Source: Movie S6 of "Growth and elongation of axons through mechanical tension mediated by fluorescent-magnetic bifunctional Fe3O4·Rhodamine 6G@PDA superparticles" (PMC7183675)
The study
The authors make fluorescent, superparamagnetic iron oxide superparticles with a polydopamine shell (FMSPs), load them into neural cells, and test whether pulling on them with a magnet affects the growth of neurites and axons.

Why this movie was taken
It is one of four conditions (with or without FMSPs, with or without magnetic field). This is the FMSP control: particles present, no magnet. Primary dorsal root ganglion neurons from 1-3-day-old rats grow in a two-compartment microfluidic chamber, designed with a cell-body compartment on the left and a distal-axon compartment on the right, joined by narrow microchannels 150 µm long. Grey is transmitted light (DIC); green should be FMSP fluorescence (Rhodamine 6G), though the caption does not state the colours. Dashed white circles probably mark growth cones, as in the matching figure. Single panel. The methods give 2.5 min per frame; no clock is printed, so the interval in this file is not certain. Scale bar 50 µm.

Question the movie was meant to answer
How do growth cones and axons of particle-loaded neurons move relative to the microchannels when no magnetic field is applied, in what direction and how fast?

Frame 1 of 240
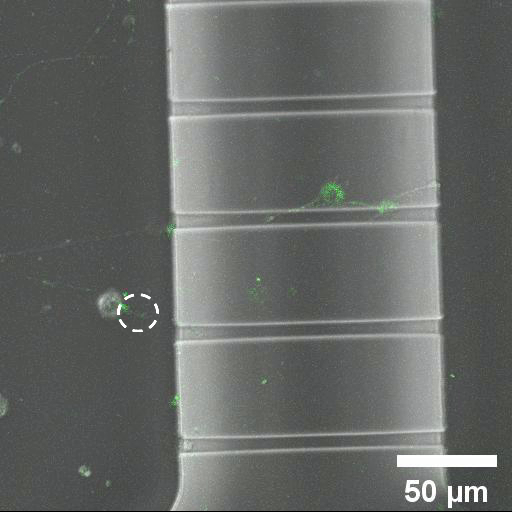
Dorsal root ganglion neurons regrow long, thin axons in culture, each led by a growth cone. Actin polymerisation pushes the cone's edge forward, adhesions couple retrograde actin flow to the substrate to produce traction, and microtubules and transported membrane extend the shaft behind. The narrow channels should admit axons while largely excluding cell bodies. Particles are typically endocytosed and carried in endosomes or lysosomes, so with no magnet here, any movement reflects the neuron's own motility, giving the baseline against which magnetic pulling is judged.

At the start, fine neurites already cross the cell-body compartment, one reaching toward a channel mouth. The circled, probable growth cone lies beside a rounded body, roughly 20 µm short of the barrier; its outline is barely resolved, and FMSP signal sits mainly at its rear edge. FMSPs also fill a cell in the barrier region around a dim centre, probably the nucleus, and mark its processes and a neighbouring swelling. That cell overlaps the wall beside a channel, so it may have squeezed beneath the device. Isolated FMSP spots could be free aggregates or debris. Particle loading is therefore uneven, and one frame cannot yet show whether the cone is advancing, pausing or retracting.

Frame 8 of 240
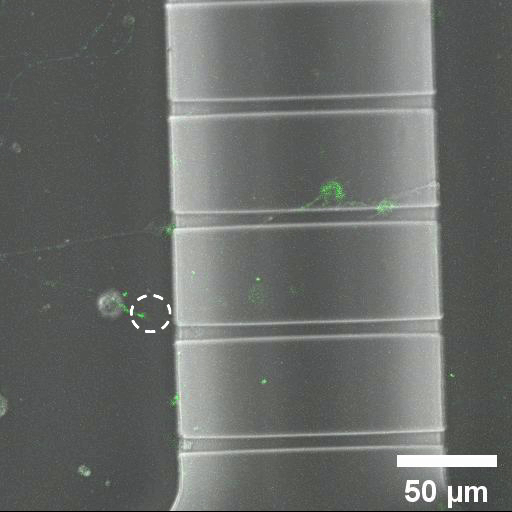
The probable growth cone is advancing toward the barrier with no magnet, consistent with the neuron's own actin- and adhesion-driven motility. The authors' marker, which follows the barely resolved cone, shifts steadily by about 6 µm, leaving its centre roughly 13 µm from the wall. At 2.5 min per frame this is about 0.35 µm/min (20 µm/h), a plausible unassisted speed for a sensory axon, though the interval is uncertain.

The FMSP signal now forms a clear streak from beside the rounded body into the rear of the circled region. Its front spot was only faint at the start, brightened partway through, then held its position while the circle kept advancing. Particle-containing endosomes may have been carried into the new shaft and stalled there, but a small focus change could also explain the brightening. The particles therefore trail the cone and do not mark its leading edge. The rounded body and the loaded barrier cell barely move, so this is local neurite extension, not general drift.

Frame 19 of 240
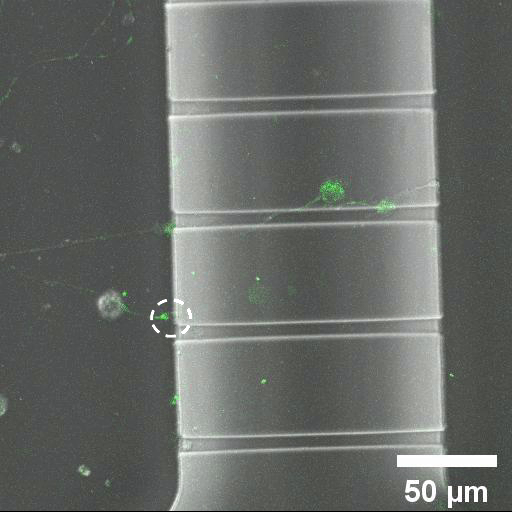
The growth cone has reached the barrier wall just beside a channel mouth, still without a magnet. Its marker moves about 10 µm in 11 frames, roughly 0.36 µm/min if frames are 2.5 min apart, so unassisted outgrowth has not slowed. No turn into the channel is visible yet.

The FMSP cluster now travels with the cone, which corrects my earlier suggestion that it had stalled. It creeps at first, covers about 6 µm in three frames (near 0.85 µm/min), then slows to roughly the cone's pace. Average fast microtubule transport is much quicker, so particle-filled endosomes are probably being carried forward with the advancing cone, perhaps with short motor-driven runs. The signal behind them thins to a faint shaft.

A faint FMSP-marked neurite also appears to reach the rounded body from farther back, so the axon may pass along that body instead of arising from it.

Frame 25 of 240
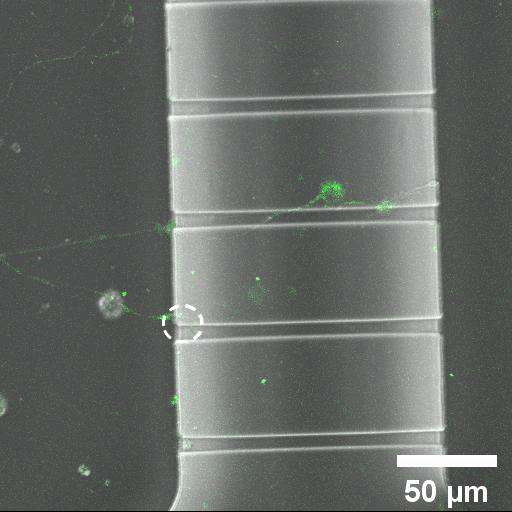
The growth cone is probably turning around the wall corner into the channel mouth, still with no magnet. Its marker moves about 6-7 µm in six frames, roughly 0.4 µm/min at the stated interval, and shifts toward the channel as well as forward. Contact guidance could do this, with actin protrusions stabilising where floor and wall offer adhesion. The cone itself is not resolved at the bright edge, so entry is not yet shown.

The FMSP cluster stretches into a streak and mostly remains outside the wall, so my view that it travels with the cone held only briefly. Particle-filled endosomes are probably spreading along the distal shaft.

The FMSP-marked neurite behind the rounded body is now clearer and meets the neurite leading to the neighbouring channel, strengthening the idea that the axon passes this body. The two could be branches or separate axons running together. The neighbouring neurite's loaded end stays at its channel mouth, so unassisted progress differs between tips.

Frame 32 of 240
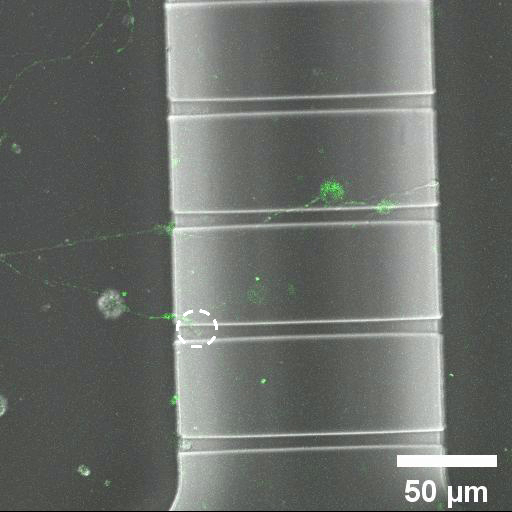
The growth cone is probably entering the channel mouth without a magnet, but entry is not yet shown. The authors' marker advances about 7-8 µm in seven frames, roughly 0.4 µm/min at the stated interval, and a weak FMSP streak now reaches about 9 µm past the wall line, so the distal axon has crossed the barrier's edge. The slanting mark visible inside the circle was already in the channel mouth in the first frames, before the axon arrived. It is probably debris or part of the device, and cannot serve as evidence of the cone.

The axon's path appears to cut across the wall corner instead of rounding it. It may be growing through a thin gap beneath the device, which would also fit the loaded cell overlapping the barrier, though a projection overlap near the bright edge could look similar. Adhesion to the shared floor could then steer the cone as much as the wall does.

Most FMSP signal remains just outside the wall. Particle-filled endosomes are probably lagging or held in the distal shaft while the less loaded cone advances. The neighbouring neurite's end is still at its own channel mouth.

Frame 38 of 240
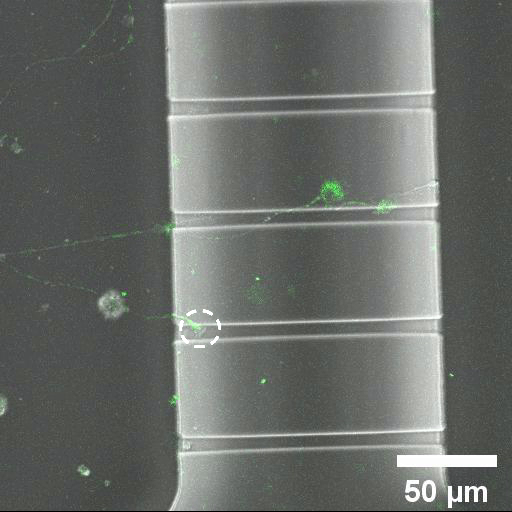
The growth cone has slowed just inside the channel mouth while FMSP-loaded cargo catches up with it. The authors' marker advances only about 2 µm in six frames, near 0.1 µm/min at the stated interval, against roughly 0.4 before. Meanwhile the brightest FMSP signal moves about 15 µm from outside the wall into the circled region, averaging about 1 µm/min and mostly early in the interval. By frame 36 it fills the channel mouth itself, which now confirms that the axon has entered. The signal outside thins, so this looks like redistribution rather than new uptake. My view that the particles were held in the shaft was too strong. Microtubule motors could be carrying particle-filled endosomes into the cone, resembling the engorgement stage of axon growth, without any magnetic pull.

The loaded shaft now clearly slants across the wall corner, strengthening the case for growth beneath the device. A faint process also appears to link the barrier cell to the neighbouring channel mouth, so the loaded end I called a stalled tip may be a swelling along a continuous neurite.

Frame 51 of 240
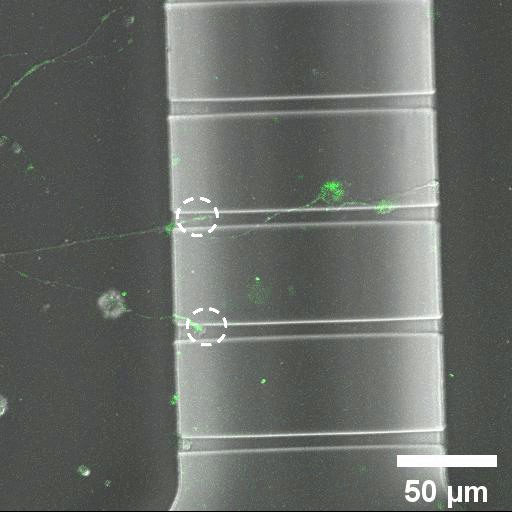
A second probable growth cone now advances into the neighbouring channel without a magnet, while the first makes little progress. The second cone's marker lingers at the mouth, then moves about 13-14 µm in nine frames, near 0.6 µm/min at the stated interval. The first moves only 3-4 µm over the whole interval, still about 0.1 µm/min. Unassisted outgrowth is therefore uneven, probably because each cone's protrusion and adhesion fluctuate independently.

In the first cone, FMSP cargo stays nearly still, so the earlier catch-up was a burst. In the second channel, an FMSP streak lies inside before the marker arrives, and the marker then catches up with it. The marker may lag the true tip, or the cone may be following a neurite already there. The loaded swelling stays at the mouth, supporting a varicosity or branch point over a tip.

In the cell-body compartment a distant neurite becomes more strongly FMSP-marked, perhaps through cargo transport. From frame 41 a thin FMSP-tipped process also grows out from cells at the field's edge, gaining about 13 µm by frame 51 (near 0.5 µm/min), so a third tip is extending at an ordinary unassisted speed.

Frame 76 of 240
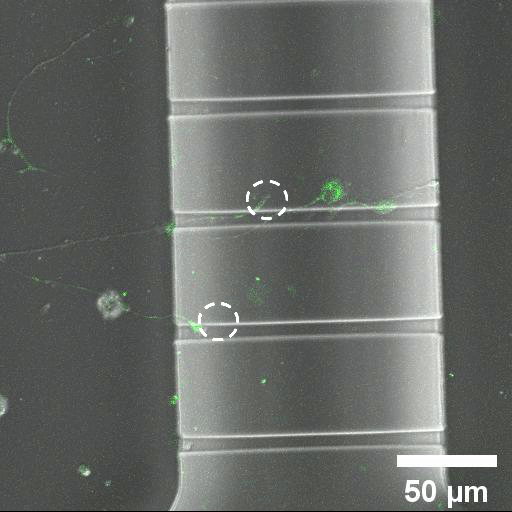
The second growth cone advances through its channel, then crosses the wall toward the loaded barrier cell, with no magnet. Its marker covers about 36 µm in 25 frames, averaging 0.57 µm/min at the stated interval: fastest at first (about 1.2 µm/min), then roughly 0.3-0.5. An FMSP streak moves up with it, and a slanting process now lies beyond the wall, strengthening the case for gaps beneath the device. The turn follows its approach to the barrier cell's process, so contact or local adhesion may steer it. The cone diverges from that process, so I was wrong to suggest one continuous neurite.

The first cone's marker still creeps at about 0.1 µm/min, while its FMSP cluster stays behind, perhaps because cargo is held in the shaft.

In the distant neurite, FMSP signal fades upstream and appears along a stretch ending in a fork, suggesting outgrowth with distal cargo transport, though sideways shifting from beyond the field could contribute.

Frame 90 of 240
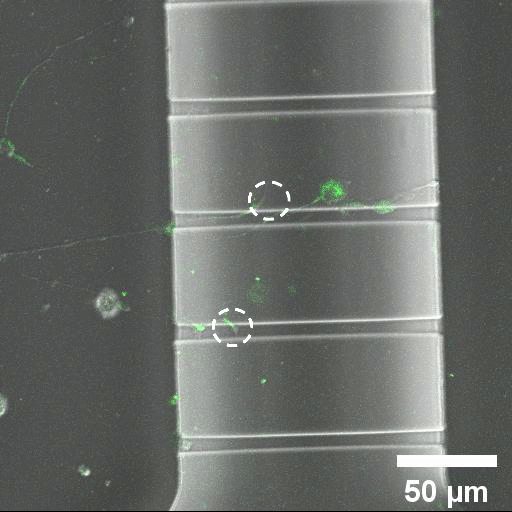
The two growth cones swap roles, still without a magnet. The first ends its long stall: its marker creeps until about frame 85, then moves 5-6 µm in five frames (about 0.45 µm/min at the stated interval). Its FMSP cluster splits, with a streak reaching into the cone and separating while the rest stays put, perhaps in a varicosity. So the cargo was only partly held in the shaft. The advancing portion ends about 16 µm ahead as a slanting process that crosses the wall line back into the channel, suggesting that the cone is reorienting along it. Motor-driven endosomes, forward flow of the distal axon, or both could produce this burst.

FMSP signal fades in the shaft behind, consistent with cargo clearing distally, though focus may contribute.

The second cone pauses near the barrier cell, advancing only about 1 µm as its FMSP streak weakens, so approaching that cell's process has not sustained growth. The distant neurite's fork resolves into a single tapered end by frame 82, which then draws back about 7-8 µm by frame 90, so outgrowth there is also reversible.

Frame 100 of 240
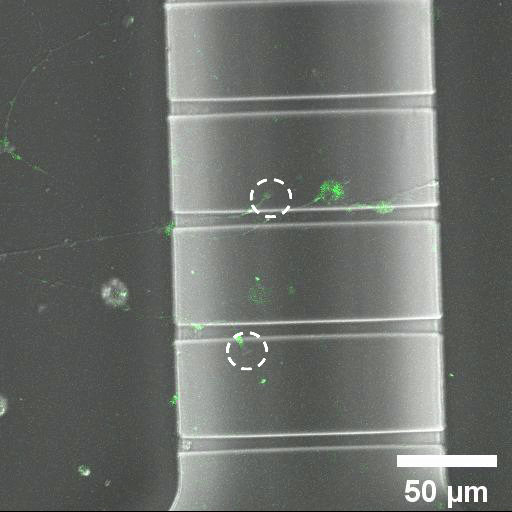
The first growth cone cuts across its channel instead of turning along it, still without a magnet. Its marker moves about 14 µm in 10 frames, near 0.56 µm/min at the stated interval, with more progress sideways than along the channel. A faint process now lies beyond the opposite wall, so my suggestion that it was reorienting along the channel was wrong. Growth through gaps beneath the device, where floor adhesion outweighs wall guidance, remains the likeliest reason.

Its advancing FMSP streak condenses into a compact cluster and moves roughly 11 µm, trailing the cone, while the older cluster stays put. Particle-filled endosomes are probably gathering in the cone's rear or neck as the actin-rich edge advances ahead.

The second cone remains nearly stalled, yet faint FMSP signal reappears at its tip, so cargo arrival alone does not restart growth. The rounded body shifts about 6 µm, mostly in the last two frames, without displacing the cone, supporting an axon that merely passes it.

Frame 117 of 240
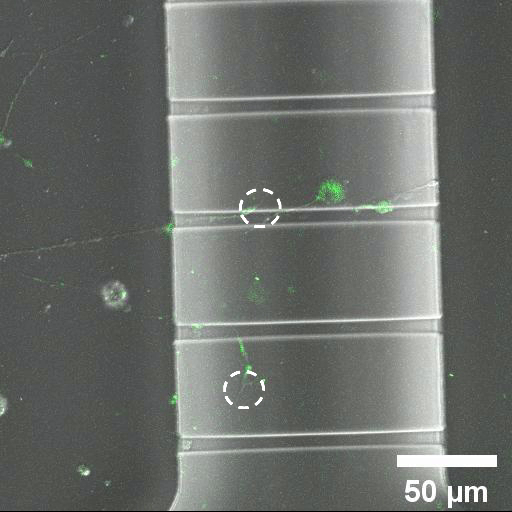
The two growth cones now move in opposite senses without a magnet. The first keeps growing almost straight across the barrier, away from its channel. Its marker advances about 19 µm, near 0.45 µm/min at the stated interval. A faint process inside the circle confirms real outgrowth, further supporting growth over the floor beneath the device.

Its compact FMSP cluster stretches into a streak about 16 µm long. The rear stays near the wall while a bead at the front follows the cone. Particle-filled endosomes are probably being spread along new shaft, so my picture of cargo simply gathering behind the cone was temporary.

The second cone's marker withdraws about 7 µm, back to the channel wall, at roughly 0.17 µm/min, and its FMSP signal gathers there. A thin, weakly loaded process nevertheless stays in place beyond the wall, losing only about 3 µm. A cone body pulling back along a retraction fibre whose end stays attached would look like this (PMC3705140), as would cargo moving backward inside a process that barely shortens. Beside the barrier cell, the loaded swelling draws in its trailing process by about 4 µm, while the barrier cell itself stays put, ruling out general drift.

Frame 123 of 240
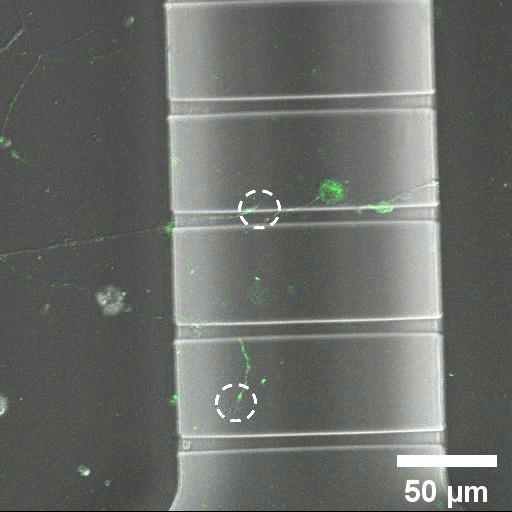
The first growth cone keeps extending across the barrier with no magnet, now veering slightly back toward the cell-body side. Its marker moves about 7-8 µm in six frames, near 0.5 µm/min at the stated interval, with a faint process still ahead of the particles. An FMSP packet leaves the bead behind it, travels about 14 µm (near 1 µm/min) and enters the cone. Because it outpaces the cone, motor-driven endosome transport probably adds to forward flow of the shaft. The bend at the old bead stays put, suggesting local adhesion anchors the axon there while cargo passes.

The second cone holds its position at the channel wall, so its retraction has stopped, perhaps where adhesion balances contraction.

In the distant neurite, the brightest FMSP swelling moves back about 8 µm while a faint tail persists toward the former tip, fitting retrograde cargo movement or partial retraction. The rounded body becomes lobed, possibly through blebbing or a focus change, while the passing axon's cone continues growing.

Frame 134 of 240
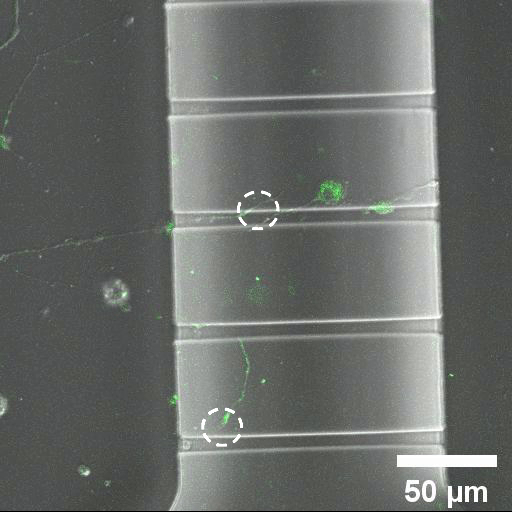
The first growth cone keeps growing across the barrier without a magnet, still veering back toward the cell-body side and now nearing the next channel. Its marker advances about 14 µm in 11 frames, near 0.5 µm/min at the stated interval, including roughly 7 µm away from the axon compartment. The channels therefore do not steer this axon, consistent with growth beneath the device.

The FMSP packet no longer outpaces the cone. It moves about 13 µm with it, lengthening in its rear while a thin, weakly loaded shaft is laid down behind. Particle-filled endosomes are probably retained in the cone's central region. The old bend still holds, as expected if the shaft is anchored and growth is added near the tip.

The second cone's marker stays at its wall, but the thin process beyond re-extends by about 4 µm, so its tip is active although its cargo stays behind. In the distant neurite the leading FMSP spot disappears and leaves signal about 9 µm farther back, while a thin tail still ends only about 5 µm short of the former tip. Backward cargo transport is therefore a better first reading than full retraction. The rounded body regains a smooth outline, so its lobed shape was transient.

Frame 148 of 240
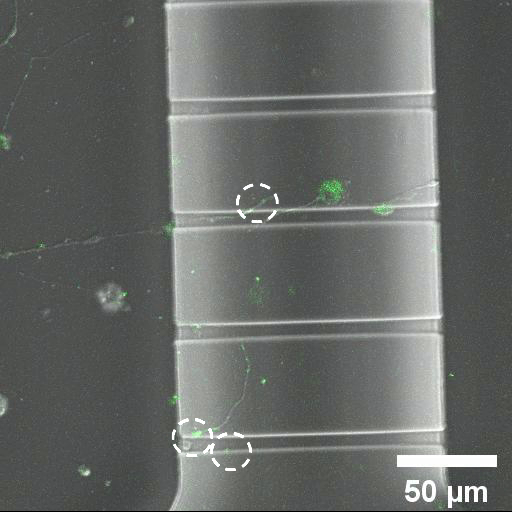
The first growth cone turns along the next channel's wall and grows back toward the cell-body compartment, with no magnet. Its marker moves about 16 µm in 14 frames (0.45 µm/min at the stated interval), nearly all of it backward. The shaft curves to run beside the wall, so my claim that channels do not steer this axon was too strong: contact may deflect it without trapping it.

The FMSP packet spreads around this turn, then gathers inside the cone, while the shaft behind dims. Particle-filled endosomes therefore still follow the advancing tip.

From about frame 142 a faint spot lies in the channel beside the turn, and a new marker appears over it at frame 145. It may be a branch formed as the cone split or budded from the shaft, although no connection is resolved.

The second cone's marker creeps about 4 µm outward across its wall. FMSP signal has already re-entered its slanting process by frame 138, so cargo refills a process that never fully withdrew. The distant neurite's tail is gone by frame 148, completing a withdrawal that its cargo began. The barrier cell's neighbouring swelling has absorbed its trailing process and become a compact body in the channel.

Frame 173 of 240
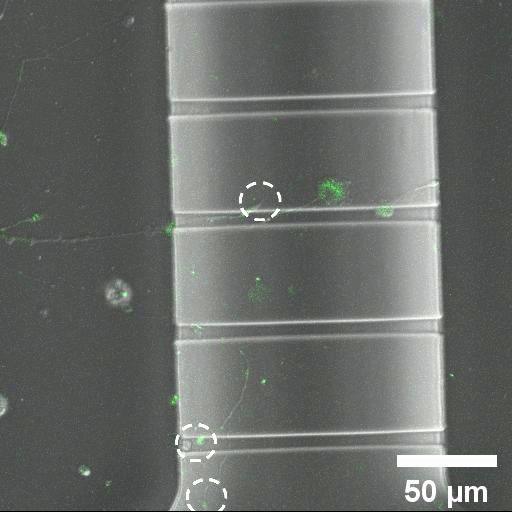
The turned axon now behaves as two competing branches, still without a magnet. The first cone's marker moves about 11-12 µm out toward the cell-body compartment by frame 162, though most FMSP signal settles in the channel mouth and only a small packet passes the wall. That packet then snaps back about 10 µm in three frames (frames 165-168, near 1.4 µm/min at the stated interval) and joins the main cluster. By frame 173 the shaft linking this cluster to the axon's bend has disappeared, leaving an FMSP bead at the bend. The branch has probably been pruned back or thinned beyond detection, leaving the cluster cut off.

Meanwhile the newer cone advances about 26 µm at 0.4 µm/min across the next barrier. A faint process now runs from the bend across the channel toward it, supporting a branch. It carries little FMSP signal, so growth does not need a heavy cargo load. Outgrowth of one branch is often accompanied by withdrawal of a sibling, perhaps through competition for tubulin (PMC3911915), but failed adhesion could also explain the loss.

The second cone's marker creeps out about 5 µm by frame 160, then slips back 3-4 µm. Near the field's edge, a new FMSP-tipped process extends beside the neighbouring neurite, whose far portion shifts sideways, perhaps under changing tension.

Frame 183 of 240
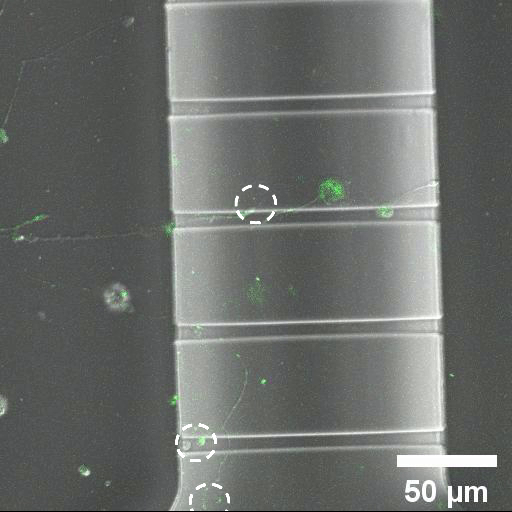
All three marked tips now pause or give ground, with no magnet. The newer branch's marker moves only about 3 µm in 10 frames, near 0.1 µm/min at the stated interval, but the branch is forking: two thin tips diverge inside the circle near the field's edge. Its slower net advance may reflect growth being shared between them. A faint shaft can be followed from the bend across the channel to this fork, strengthening the case for a branch.

The FMSP cluster left in the channel mouth is round and still, with no visible shaft reaching it. It may be a detached remnant, so its stillness says little about competition between living branches. The FMSP bead at the bend lasts until about frame 180 and then vanishes, as expected if the lost branch's last cargo disperses along the main shaft.

The second cone's marker gradually slips back 2-3 µm as its slanting process fades, perhaps because adhesion is weakening again.

In the cell-body compartment, the FMSP-tipped process lengthens about 3-4 µm by frame 178, then its cargo begins to back up. Its apparent junction with the neighbouring neurite shifts toward the barrier, which neurite zippering under tension could explain.

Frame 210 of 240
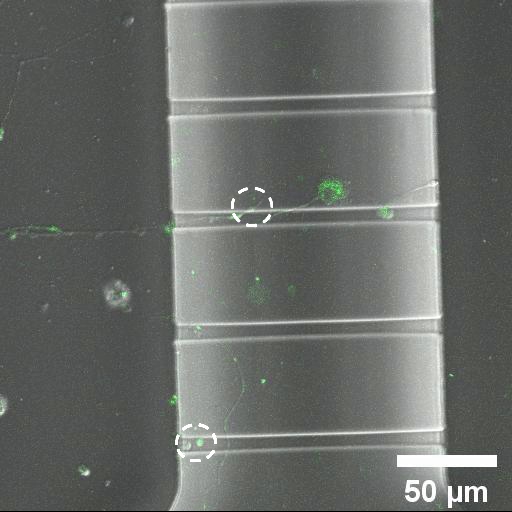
The FMSP cargo in the cell-body compartment's free process first backs up, then returns as the process advances and meets the neighbouring neurite. By frame 189 the FMSP front has withdrawn about 14-16 µm, while the thin process shortens by only about 5 µm, so much of this is backward transport inside an intact process. From about frame 194 cargo streams back and the tip advances about 15 µm to a swollen, cone-like end by frame 203 (near 0.5 µm/min at the stated interval). By frame 210 this end has dropped about 5 µm sideways onto the neurite and lies 4 µm farther back. Adhesion between the two against their tension, as in axon zippering (PMC5478281), could do this without a magnet.

The newer branch's marker disappears at frame 188, but its two thin arms still run to the field's edge, so its cones probably grew out of view. The round FMSP cluster in the channel mouth stays still and visibly unconnected.

The second cone's marker slips back 4-5 µm by frame 197, then recovers 2-3 µm. At its furthest withdrawal the thin process reaches well beyond the circle, and FMSP signal re-enters it by about frame 204. The marker therefore tracks the loaded cone body better than the true tip.

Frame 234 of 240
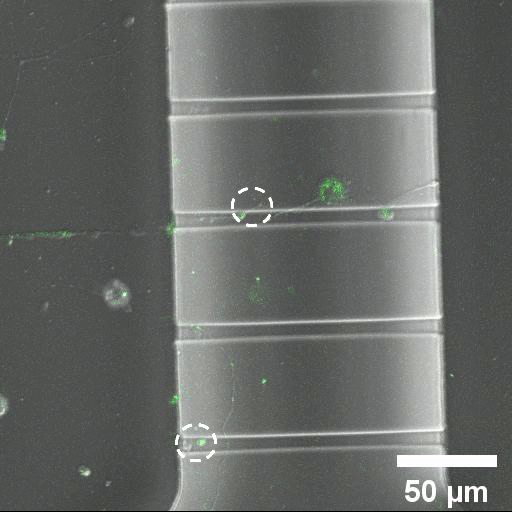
The FMSP cargo beside the neighbouring neurite backs away and then surges forward along it, with no magnet. Its front withdraws about 19 µm by frame 222 (near 0.65 µm/min at the stated interval), regains that distance in about five frames, advances roughly 8 µm more, then slips back about 4 µm. Some 13 µm of the rebound falls between two consecutive frames, at least 5 µm/min. That is faster than any cone here but well within motor-driven endosome transport, which averages near 2 µm/s in dorsal root ganglion axons (PMC4674899). Endosomes reversing inside a bundled process are therefore likelier than a tip retracting and regrowing, though the tip membrane is unresolved.

The first axon straightens. The bulge in its curved shaft moves about 5 µm toward the cell-body side, and the newer branch's fork point slides about 8 µm outward between frames 214 and 226, until only one shaft runs to the field's edge. One arm has been lost or has zippered onto the other. Tension, perhaps from a cone pulling beyond view, probably freed weak mid-shaft adhesions.

The second cone's marker is still, and the FMSP cluster left in the channel mouth remains round and unconnected.

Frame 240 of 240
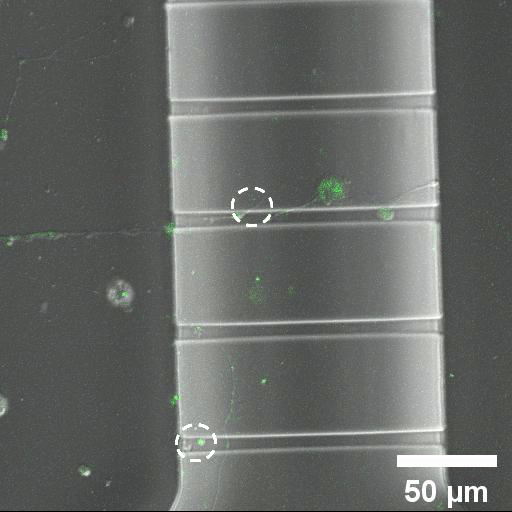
The FMSP cargo in the cell-body compartment is withdrawing again with no magnet, while the second cone's marker does not move. The cargo front backs up about 6-7 µm in six frames, roughly 0.4 µm/min at the stated interval. The beaded neurite ahead of it remains continuous to the channel mouth, so loss of that axon is unlikely. Retrograde endosome movement within the bundle or retraction of a companion process would both fit, as the tip membrane is still unresolved.

The first axon's shaft nearly holds its position, so its straightening has slowed, and its single remaining distal shaft still runs out of the field. The other circle surrounds only the round FMSP cluster, with no shaft leading to it. FMSP signal in the second cone weakens without the marker moving, probably through cargo redistribution or focus.

Over the whole movie, unassisted cones moved at about 0.1-0.6 µm/min, with brief faster advances, stalls, turns, a lost branch and retractions. No marked cone visibly reached the axon compartment: the second ends only about 40 µm into the barrier region, and the first crossed channels sideways. In this field, particle loading alone imposes no shared direction.

